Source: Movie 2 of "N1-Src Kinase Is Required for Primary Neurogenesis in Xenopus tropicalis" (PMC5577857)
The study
The authors use antisense morpholino oligos (AMOs) against the splice acceptor (a) and splice donor (d) sites of the n1-src microexon, designed to block n1-src splicing while leaving c-src intact, and ask what n1-src does in early development of the nervous system.

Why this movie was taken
It is part of a touch-response assay. Stage 28 embryos had been injected on both sides at the two-cell or four-cell stage with 10 ng total of n1-src AMO a+d; a companion movie shows Stage 28 embryos injected with a standard control morpholino. In the assay, a stationary embryo is lightly touched on its side with the tip of a pair of forceps, and whether it immediately swims out of the field of view is scored. Single panel, with no fluorescent marker described. The movie is stated to be in real time; no clock or scale bar is visible in the frames supplied, and the frame rate is not given.

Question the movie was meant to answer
How do n1-src AMO-injected Stage 28 embryos behave when touched, in posture and movement?

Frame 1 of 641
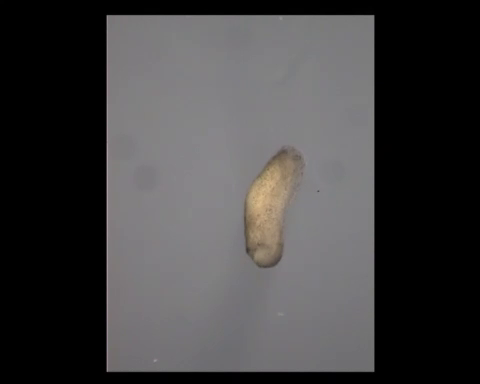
The animal is a single n1-src morphant *Xenopus tropicalis* embryo at about the age when touch-evoked swimming begins. From other work in *Xenopus*, Rohon-Beard sensory neurons in the dorsal spinal cord send free endings into the trunk skin. When touched, they excite interneurons that carry the signal across the cord, and spinal networks drive motor neurons so that the segmented myotomes on the two sides contract alternately. A light touch on the flank therefore tests the whole chain, from skin ending through cord and neuromuscular junction to muscle. Ciliated epidermal cells can also make embryos glide slowly, without any help from neurons or muscle.

The embryo now lies untouched, with no forceps tip in contact. Its blunt head, probably marked by the cement gland as a dark patch at one edge, is opposite a more translucent tailbud with a thin fin margin. The yolk-filled belly bulges along one side, while the opposite, probably dorsal, side is concave, so the body axis is bent rather than straight. That could be a lasting posture, uneven axial growth or a momentary muscle flexure; one frame cannot separate these, nor show whether the embryo is still. If n1-src loss has disrupted the neural circuit, touch should fail to evoke coordinated swimming.

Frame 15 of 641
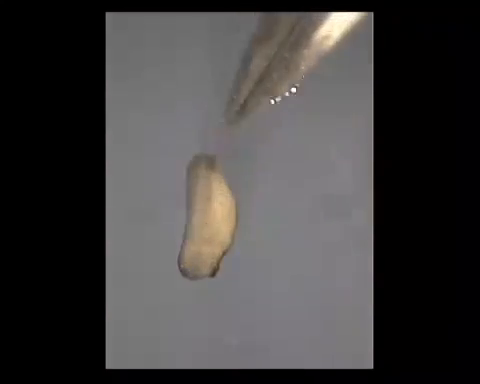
The embryo rests motionless as the forceps approach, so its touch reflex has not yet been tested. The tip comes close to the tailbud but a gap of water remains. Rohon-Beard endings in the skin have therefore probably had little direct stimulation, and the lack of swimming does not yet indicate a defect.

This is probably a different embryo, or a new clip. Between the first frame and the forceps' appearance, the belly switches sides and the skin looks less speckled, too abrupt to read as swimming. The first note's "single embryo" should not be assumed for the whole movie.

Here the yolk-filled belly bulges ventrally beside a paler dorsal band, probably the axial muscle and neural tube, and the back is mildly concave. This curve holds throughout the approach, favouring body shape or sustained posture over a brief muscle twitch. Whether n1-src loss causes it cannot be told without the control.

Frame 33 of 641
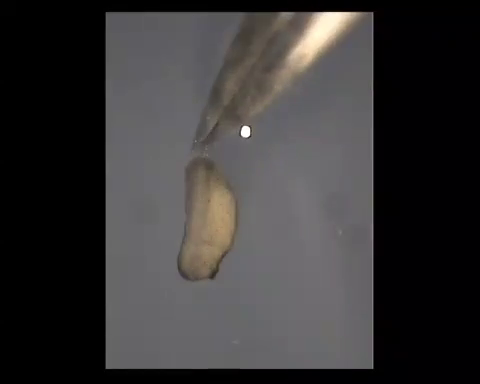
The embryo stays at rest while the forceps tip closes to within a sliver of the tailbud, perhaps grazing it. Its outline, dorsal concavity and position hold throughout, with no flexure, twitch or swimming. The tailbud is not dented or pushed, so there is no proof that the tip has deformed the skin enough to excite Rohon-Beard endings. In hatchling *Xenopus laevis*, older than these embryos, one skin stimulus evokes the first swimming flexion after a variable 60-160 ms (PMC6292811). If the tip is touching, a failure somewhere between skin and muscle is therefore possible. If it is not, this is simply normal quiescence, as the water pushed ahead of the tip is probably a weak stimulus.

The embryo does not visibly drift either, so any ciliary gliding is too slow to show over this short interval. The unchanged curve further favours fixed body shape or sustained tone over a twitch. Dark skin specks are now clearer, so speckling was poor evidence for a change of embryo.

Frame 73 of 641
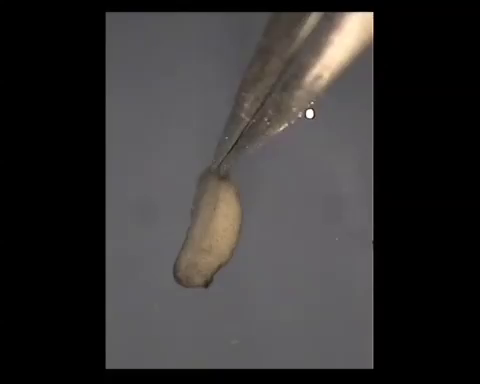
The embryo is now touched and pushed, yet it does not swim away. The forceps tip meets the tailbud, and as it presses on, the whole body shifts and pivots with it. Body length and the mild dorsal concavity stay nearly the same, with no alternating bends, so this is probably passive displacement rather than myotome contraction. A gap was still visible just before contact, so the earlier "grazing" was probably not a touch, and the stillness then was uninformative.

This first convincing stimulus suggests failure somewhere from Rohon-Beard ending to spinal network, motor neuron or muscle; behaviour alone cannot say where. In other work, n1-Src is a neuron-specific kinase, so a neural fault is plausible. Two cautions remain: the tip met the tailbud, where sensory innervation may be sparser than on the flank used for scoring, and a single very brief twitch could be missed between the frames examined.

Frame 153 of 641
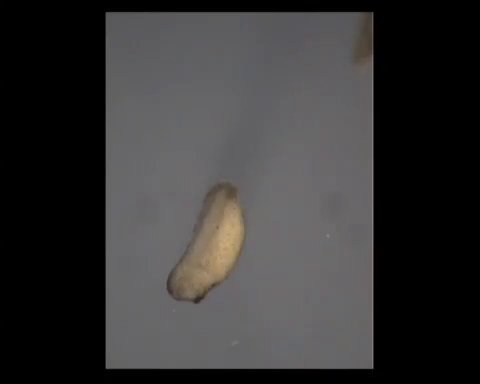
The embryo answers the prodding with a clear C-bend while the forceps are still at its tailbud, but does not swim. It lies passively through repeated taps. Then, shortly after the tip presses deeper, the trunk folds toward the back within about four frames, the body shortens end to end by nearly a tenth, and the bend peaks just as the tip lifts off. It opens again within about four frames.

The fold lies mid-trunk, away from the tip, and earlier pushes only pivoted the body, so axial muscle contraction is more likely than passive buckling. A weaker bend at the head-trunk junction follows with the forceps out of reach and fades slowly, which drag by the tip would not explain. Myotomes can therefore shorten, probably under motor drive from the cord, which weakens the earlier idea of complete failure between touch and muscle. What is missing is the sustained left-right alternation that drives swimming. The timing fits a response to the deeper press, but one pairing does not prove it. In a side-lying embryo, lateral flexures would bend partly along the viewing axis and be easy to miss.

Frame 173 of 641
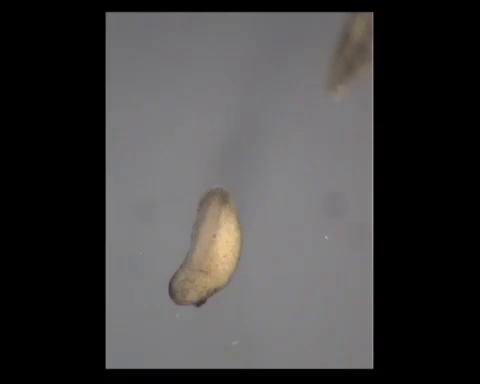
The embryo now contracts its axial muscle with nothing touching it. Its mild dorsal concavity deepens within about six frames into a C, deeper than the bend during prodding, with head and tail drawn together; the trunk then relaxes in about the same time to its starting posture, while the forceps tip stays about a body length away. At a probable 30 frames per second the whole event lasts about 0.4 s. This shows directly that the embryo can flex without being pushed, and supports reading the bend during prodding as muscular too.

The belly narrows in view as the bend peaks and broadens again afterwards, so the body probably also rolls. The contraction could therefore be one-sided, or shared by both sides' dorsal muscle; this view cannot separate them. No opposite bend follows and the embryo barely moves from its place, so no swimming rhythm is visible. Without a fresh touch, the flexure is either spontaneous or a delayed after-effect of the prodding. Motor drive from the cord is likely, but activity arising in muscle is not excluded.

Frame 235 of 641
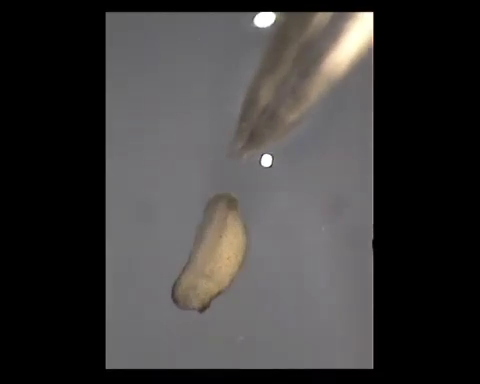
The embryo flexes again, more weakly, with the forceps about a body length away, and only then falls quiet. Soon after relaxing from the deep C-bend it folds toward the back within about two frames and reopens over the next four to six, some 26 frames after the previous peak. A still milder concavity follows about 12 frames later. The flexures shrink and then stop, so motor drive to the axial muscle probably comes as a short, fading series of bursts rather than one event. Since it follows prodding, an after-discharge of the spinal cord is possible, though spontaneous activity is not excluded. In wild-type *Xenopus*, swimming networks excite the two sides in fast alternation; these bursts are far apart and show no opposite bend.

A mild dorsal concavity remains between flexures, which supports a resting body shape or steady tone. Late changes in outline, as the forceps disturb the water surface, are ambiguous. While floating specks stay put, the embryo creeps head-first by nearly a tenth of a body length, which fits slow gliding on epidermal cilia. The tip is still clear of the skin, so the late stillness is not another failed touch response.

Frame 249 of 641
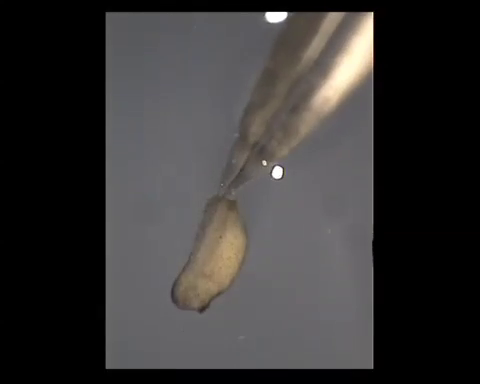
The embryo stays quiet until the forceps reach its tailbud again, giving a steadier baseline for a second touch test. Its mild dorsal concavity, head-trunk angle and position barely change during the approach, so no spontaneous flexure intrudes. Only at the end does the tip meet the tailbud, whose rounded end looks slightly flattened, though the tip may partly overlap it in view. Rohon-Beard endings there may therefore just have been stimulated.

No bend follows yet, but contact is only a few frames old at most. In hatchling *Xenopus laevis* the first flexion of swimming follows a skin stimulus by 60-160 ms (PMC6292811), or two to five frames if the movie runs at about 30 per second, so this is too soon to call a failure. If the trunk flexes next, this quiet lead-in would favour a touch-evoked response over a spontaneous one; if it stays still, the case for a weak or raised-threshold reflex grows. The concavity, held without movement, again fits a resting body shape or steady tone.

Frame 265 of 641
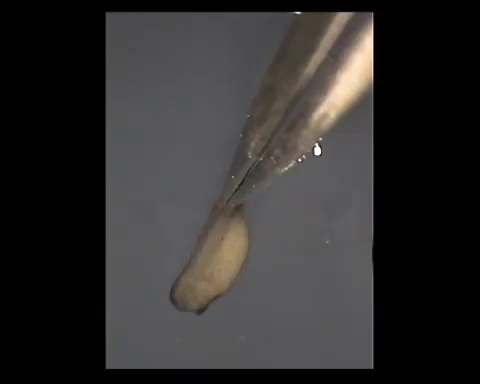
The embryo still does not swim or make a clear C-bend as the forceps press on its tailbud, so this renewed touch also fails to evoke immediate escape. The tip stays at the tailbud throughout. Late in the interval the tail end shifts toward the belly side as the forceps advance, while the head stays almost in place. The trunk tilts and looks slightly shorter, most simply from passive pivoting and the tip overlapping the tail, though slight compression or a small roll is possible.

That displacement makes real skin contact more convincing than before. Sixteen frames probably last about half a second, longer than the 60-160 ms to first flexion in hatchling *Xenopus laevis* (PMC6292811). Stillness alone is weak evidence, however: in the companion control movie, embryos lie unmoving beneath the forceps for over a second before they flick and swim, so the moment of an effective touch is hard to see. Earlier prodding ended in a C-bend, so a weak, variable or raised-threshold reflex fits better than an absent one. Because muscle can shorten, the shortfall more likely lies in sensory input or spinal drive, but sparse tailbud innervation remains an alternative.

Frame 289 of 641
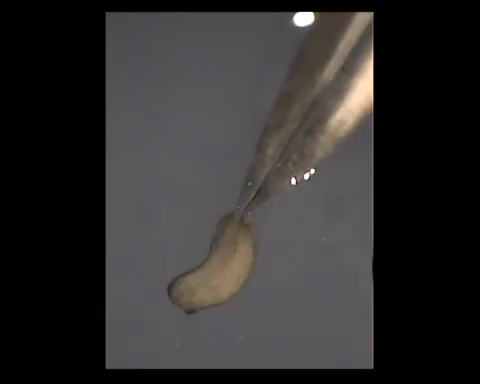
The embryo again flexes its trunk while its tailbud is being tapped, as it did in the first round of prodding. The forceps lift clear, press again and lift a second time without any clear bend. Then, within about four frames and as the tip returns, the dorsal concavity deepens sharply and the head swings toward the back. The presses just before only shifted or pivoted the body, and the bend lies mid-trunk, away from the tip, so active axial muscle contraction is more likely than passive buckling.

A second bend timed to contact, after a long quiet stretch, favours a reflex with a raised threshold over an absent one: repeated taps may have summed Rohon-Beard input until spinal neurons fired. In hatchling *Xenopus laevis*, excitation of the hindbrain neurons that start swimming can outlast a brief touch by nearly a second (PMC6292811), so such summation is plausible. However, the embryo has also flexed unprovoked, so coincidence remains possible, and the exact order of contact and bend is unresolved. The embryo shows no opposite bend or escape yet, so alternating swimming drive remains undemonstrated.

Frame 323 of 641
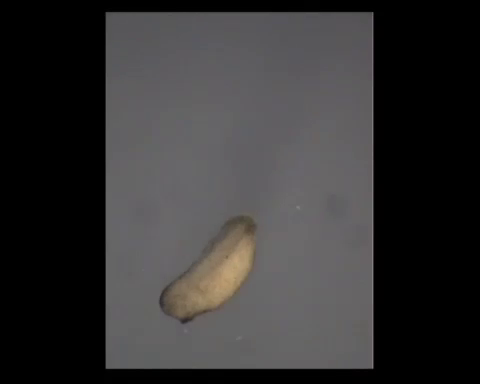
The embryo relaxes and stays where it is, so this touch-associated flexure does not become swimming. The trunk has mostly straightened soon after the forceps lift off, with the head swinging back away from the dorsal side. About 16 frames after the peak, with the tip already well clear, the head and trunk draw together again in a much weaker bend that fades within a few frames; after that the body changes little as the tip leaves the field. The embryo shows no opposite bend, although strokes shorter than the gaps between the frames examined could be missed. Spinal drive probably produced one strong burst and a weak follower without sustaining fast left-right alternation. Because the first straightening coincides with release of the tip, elastic recoil from passive bending remains possible, but the untouched follower and the similar untouched C-bend favour muscle.

The dorsal edge is now nearly straight, so earlier notes gave too much weight to a fixed concave body shape: some of that curve was probably residual muscle tone or a different roll of the body. Its shortfall is in escape swimming, not in all movement, but the circuit site remains unknown.

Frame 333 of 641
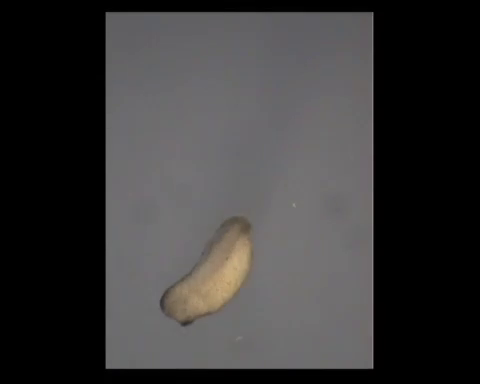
The embryo begins another trunk flexure with no forceps near it, so its axial muscle is again being activated without a fresh touch. It lies quiet with a nearly straight back for most of the interval. Then, within about two frames, the dorsal edge becomes concave at mid-trunk and the tailbud swings toward the back, while the head hardly moves. An onset this fast after stillness fits muscle contraction, probably a burst of motor output from the cord; growth, ciliary gliding or slow drift would not bend the trunk so abruptly.

The bend has the same direction as the earlier flexures, and no opposite bend is visible yet. Spontaneous motor bursts are known in young *Xenopus* embryos, but a delayed after-effect of the tapping is also possible. Repeated untouched flexures make coincidence a stronger explanation for the bend during tapping, so the raised-threshold reflex suggested earlier is now less secure.

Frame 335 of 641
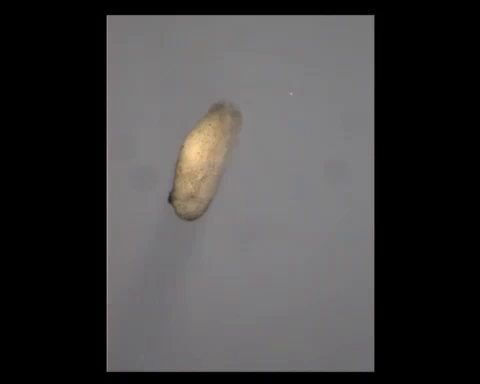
The movie has almost certainly cut to a new clip, so this is not the flexing embryo carrying on. Within two frames the body has changed place and the belly and back have swapped sides, with no intermediate stroke and a different debris pattern; a swimming stroke would not explain all of this. The outcome of the last untouched flexure is therefore lost: it may have relaxed as before, or an opposite bend could have followed.

The embryo now shown, probably another n1-src morphant though possibly the same one repositioned, lies untouched with its cement gland on the ventral side of the head. Its trunk is nearly straight, with only a slight tilt at the tailbud, which further weakens the idea of a fixed dorsal concavity shared by morphants, although a different roll could hide a bend. Its skin touch pathway has not yet been tested in this clip. The cut also supports the early suspicion that the movie joins several trials, so responses should be judged clip by clip.

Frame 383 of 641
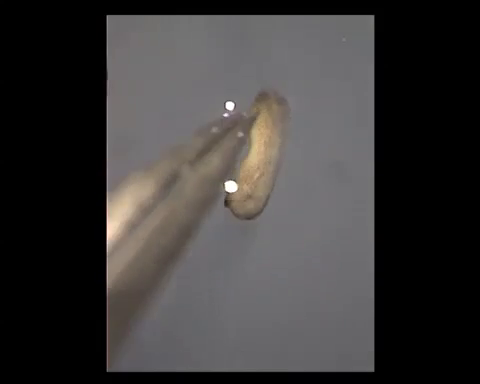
The embryo lies quiet until the forceps reach its trunk, so this clip also begins from an untouched resting state. During the lead-in it stays nearly straight on its side, with no spontaneous flexure. Its shifts are dish or water movement, since its body does not bend and floating specks move with it. This also makes a change of place poor evidence for a cut, although the earlier swap of belly and back still supports one.

In the last few frames the tip reaches the rear belly flank, nearer the scored site than the earlier tailbud taps. The belly edge abruptly looks hollow and the trunk narrower, but this is probably refraction rather than muscle: it appears at once as the forceps break the water surface, runs headward where water separates skin from forceps, and control embryos in the companion movie are distorted in the same way as the forceps enter, well before they move. Head and tailbud hold their places and the back does not bend. Whether the tip has yet pressed the skin, and so excited Rohon-Beard endings, cannot be told.

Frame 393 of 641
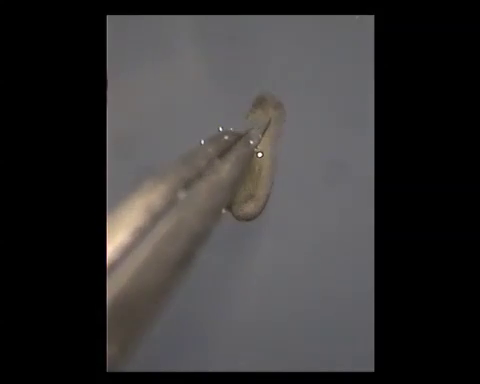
The embryo does not swim away even though the forceps advance from the rear belly edge across its flank and stay there. Head and tailbud hold nearly the same places, body length hardly changes, and the visible back shows no alternating bend. Ten frames probably last about a third of a second, longer than the 60-160 ms to first flexion in hatchling *Xenopus laevis* (PMC6292811), yet this is not by itself a failed response: control embryos in the companion movie also lie still with the forceps over the flank for more than a second, then flick and leave. The forceps may be partly above the embryo rather than on it, so the effective touch may still be to come.

The forceps could also hold the embryo down and mask weak muscle contraction, and they hide most of the belly edge, so its shape cannot be judged. If the tip is already pressing on skin, sparse tailbud innervation would no longer explain a missing escape in this clip, and a shortfall in Rohon-Beard input, spinal drive or motor output would remain possible; the behaviour cannot tell them apart.

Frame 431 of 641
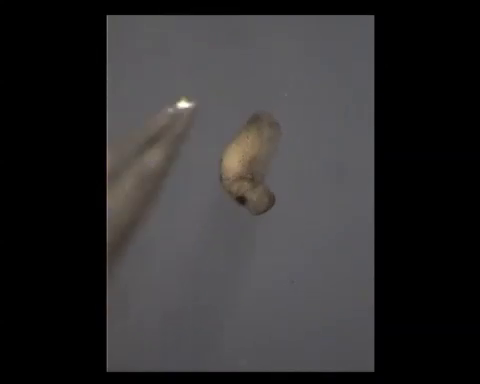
The embryo now bends strongly toward its back as the forceps leave, after staying in place under them for most of the interval. Its head end first looks narrower and darker while the tip still overlies the trunk, suggesting a roll or the start of flexure. Within about six frames, head and tailbud draw closer, the back folds sharply behind the head, and the forceps are clear of the skin. This resembles the untouched C-bends of the first clip, so axial muscle contraction, probably driven by a motor burst from the cord, is more likely than passive folding.

The bend starts about 40 frames after the forceps first cover the flank. That need not be abnormally late, because control embryos in the companion movie flick after 35-55 frames under the forceps. What differs is the outcome: the controls coil and turn within a frame or two and swim off in under a second, whereas this embryo folds, stays in place and does not leave. The bend may therefore be a touch response that fails to become swimming; release of the tip or a spontaneous burst are alternatives. The belly is convex again, as expected if its earlier hollow was only refraction.

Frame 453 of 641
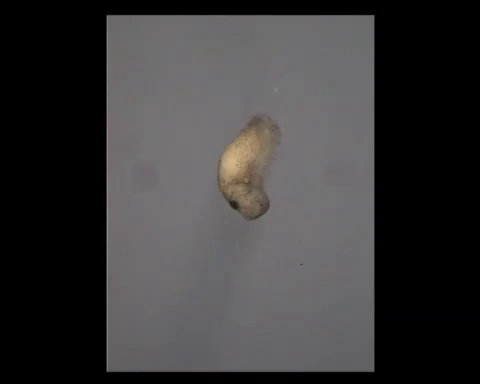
The embryo relaxes and then flexes again with the forceps gone, so its axial muscle is being activated in repeated, separate bursts. The sharp bend opens within about seven frames to a nearly straight back, and a faint mid-trunk concavity comes and goes. Then, within about four frames, the trunk folds toward the back again, in almost the same shape and place. This recurrence makes passive folding, or release of the tip as the only trigger, less likely for the previous bend. Intermittent spinal motor bursts, spontaneous or outlasting the prodding, fit better.

Both times the near flank creases behind the head and the cement gland turns into view, suggesting a twist and probably shortening of the near-side myotomes, though dorsal muscle on both sides could contribute. Wild-type *Xenopus* swimming alternates sides many times per second; here the visible bends share one direction, lie about 22 frames apart and do not propel the embryo. Brief opposite strokes, or bends along the viewing axis, could still be missed.

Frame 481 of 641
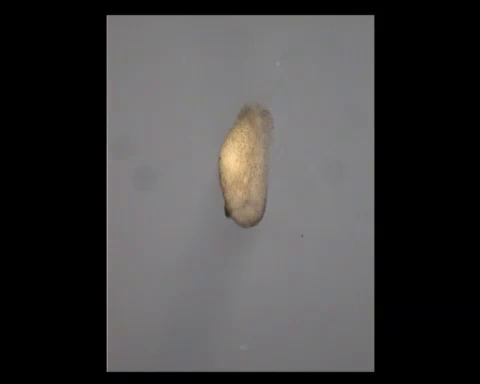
The embryo keeps cycling between contraction and relaxation with no fresh touch, so intermittent motor drive still outlasts the prodding. It holds the sharp bend for at least about five frames, straightens within the next four, shows a mild concavity, nearly straightens, then folds hard again within about two frames, holds for about five and reopens just as fast. The strong bends recur about every 24 frames, or roughly 1.3 times a second if the movie runs at about 30 frames per second, whereas wild-type swimming cycles many times per second. Spinal networks are probably producing slow bursts, which may resemble the flexures of younger *Xenopus* embryos, though delayed maturation is a guess.

The mild bend falls halfway between the two strong ones, as the previous mild concavity did. In each strong bend the near flank creases and the cement gland turns into view; in the mild one the flank stays smooth and the gland sits at the edge. Regular strong-mild succession would fit slow left-right alternation, with the far-side contraction seen poorly in a side-lying embryo, so the previous note's "one direction" was too firm; a weaker burst on the same side remains possible. Either way, the embryo stays on its side and does not swim off.

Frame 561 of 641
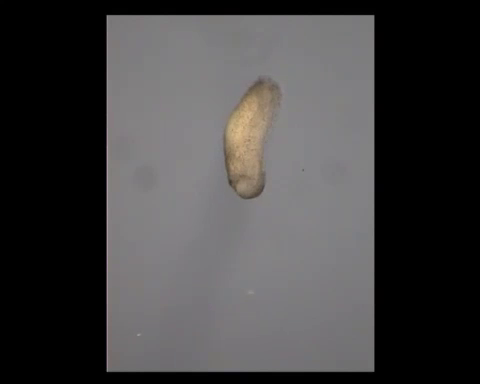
The embryo keeps flexing its trunk long after the forceps left, but the flexures are now shallower and still produce no escape. It bends toward the back about six times, on average every 14 frames, with the back notched just behind the head, and nearly straightens between most bends. None reaches the sharp fold of the earlier strong bends, and the near flank no longer creases, so motor drive to the axial muscle is probably weakening while continuing in repeated bursts. A change in body roll could also make bends look milder, and strokes to the other side, along the viewing axis, would be hard to see.

The embryo also creeps head-first relative to floating specks, by roughly a fifth of a body length over the first two-thirds of the interval, probably by cilia beating toward the tail. Late in the interval embryo and specks shift tail-first together, which is water or dish movement. The curvature change is not explained by that drift and supports active muscle. The embryo still lies on its side: what it lacks is righting and swimming, rather than all movement. The circuit site is still unknown.

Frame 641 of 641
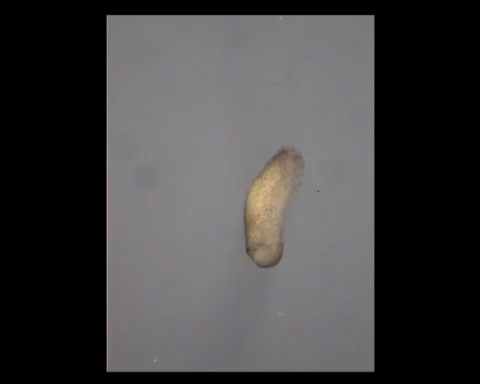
The embryo advances slowly head-first but still makes no swimming escape, and ciliary gliding by its epidermis is the likeliest cause. It gains about 0.4 of a body length on the floating specks in 80 frames, fairly steadily, and keeps advancing after they have almost stopped. At about 30 frames per second this is some 0.15 body lengths per second, far slower than swimming. A steady pace that does not jump with each bend fits cilia beating toward the tail, which needs neither neurons nor muscle. Water moving differently at the embryo's depth, or thrust from the flexures, could contribute.

Its trunk still flexes toward the back about every ten frames. One bend early in the interval is nearly as deep as the earlier strong folds; the rest are mild. Motor bursts therefore continue, more often than before but mostly weak, and without visible alternation.

Across the clips, these morphants flex yet stay on their sides and do not swim off, whereas the two control-injected embryos in the companion movie flick, turn and leave the field in under a second. That is consistent with impaired sensory input or spinal patterning after n1-src loss, although so few embryos, and possible off-target effects of morpholinos, limit the inference.

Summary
In *Xenopus* embryos at swimming stages, touch excites Rohon-Beard endings in the skin. Hindbrain and spinal networks then drive the left and right myotomes alternately, and the embryo swims off. These n1-src morphants show only parts of that behaviour. In the first clip (frames 3-333) an embryo lies quiet until prodded on the tailbud, makes a C-bend during contact (125-133), then flexes untouched and ever more weakly (about 161, 187, 199). After a quiet stretch it bends again during tapping (287-291), with a weak follower (about 307) and another bend just starting as the clip ends (333). After a cut (by 335), probably to another embryo, forceps cover the flank (383-425) and a strong bend appears as they leave (425-433). Strong bends recur about every 22-24 frames with milder ones between (433-479); shallower flexures continue to the end (489-641), while the embryo creeps head-first, probably on cilia. Both embryos stay on their sides.

Frame 1 is a copy of the last frame, so its curve is a late posture of the second clip, not a pre-touch one. The file probably runs at about 30 frames per second.

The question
When touched, these embryos neither right themselves nor swim away. They are not paralysed: they flex toward the back during contact (125-133, 287-291), as the forceps leave (425-433) and untouched (161, 187, 433-641), but stay in place or creep. Their posture, always side-lying, varies from nearly straight (335-380) to mildly concave (15) to sharply folded (433, 455, 479), so no fixed curvature is established. In the companion control movie, two embryos also lie still beneath the forceps for 36-53 frames, then coil, and are out of view within about 17-25 frames; controls are described as righting themselves. The difference is thus the outcome of the response more than its delay. Tailbud rather than flank contact in the first clip, forceps hiding the trunk, and brief or out-of-plane strokes limit the reading. Two clips cannot locate the fault or exclude morpholino side effects.

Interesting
1. Flexures come in fading bouts that begin with prodding: none is seen before touch in either clip (3-41, 335-380), but after the flank touch they recur every 8-24 frames for 200 frames. Touch may therefore reach motor neurons yet evoke slow bursts instead of fast swimming. The bouts are clear; a touch trigger is probable but rests on two embryos. Many calibrated flank touches, with equally long untouched recordings, would test it.

2. Strong bends alternate with mild ones at half the interval (433-479). This could be slow left-right alternation seen from the side, at about 1.3 cycles per second, or same-side bursts of varying strength. I am unsure which. High-speed dorsal video and ventral root recordings on both sides would decide. A later paper from the same line of work reports that n1-src knockdown reduces differentiation of motor, inter- and sensory neurons (PMC12369926), so a sparse primary circuit is a plausible cause; counting these neurons in embryos filmed for touch, and rescue with AMO-resistant n1-src mRNA, would test the link.

3. Both embryos creep head-first relative to floating specks, about 0.05 body lengths per second in the first clip (155-215) and 0.15 in the second (561-641). Epidermal cilia probably still work, which would point away from general ill health. Water flow remains possible. Tracking paralysed control and morphant embryos against passive beads, with cilia imaging, would test it.

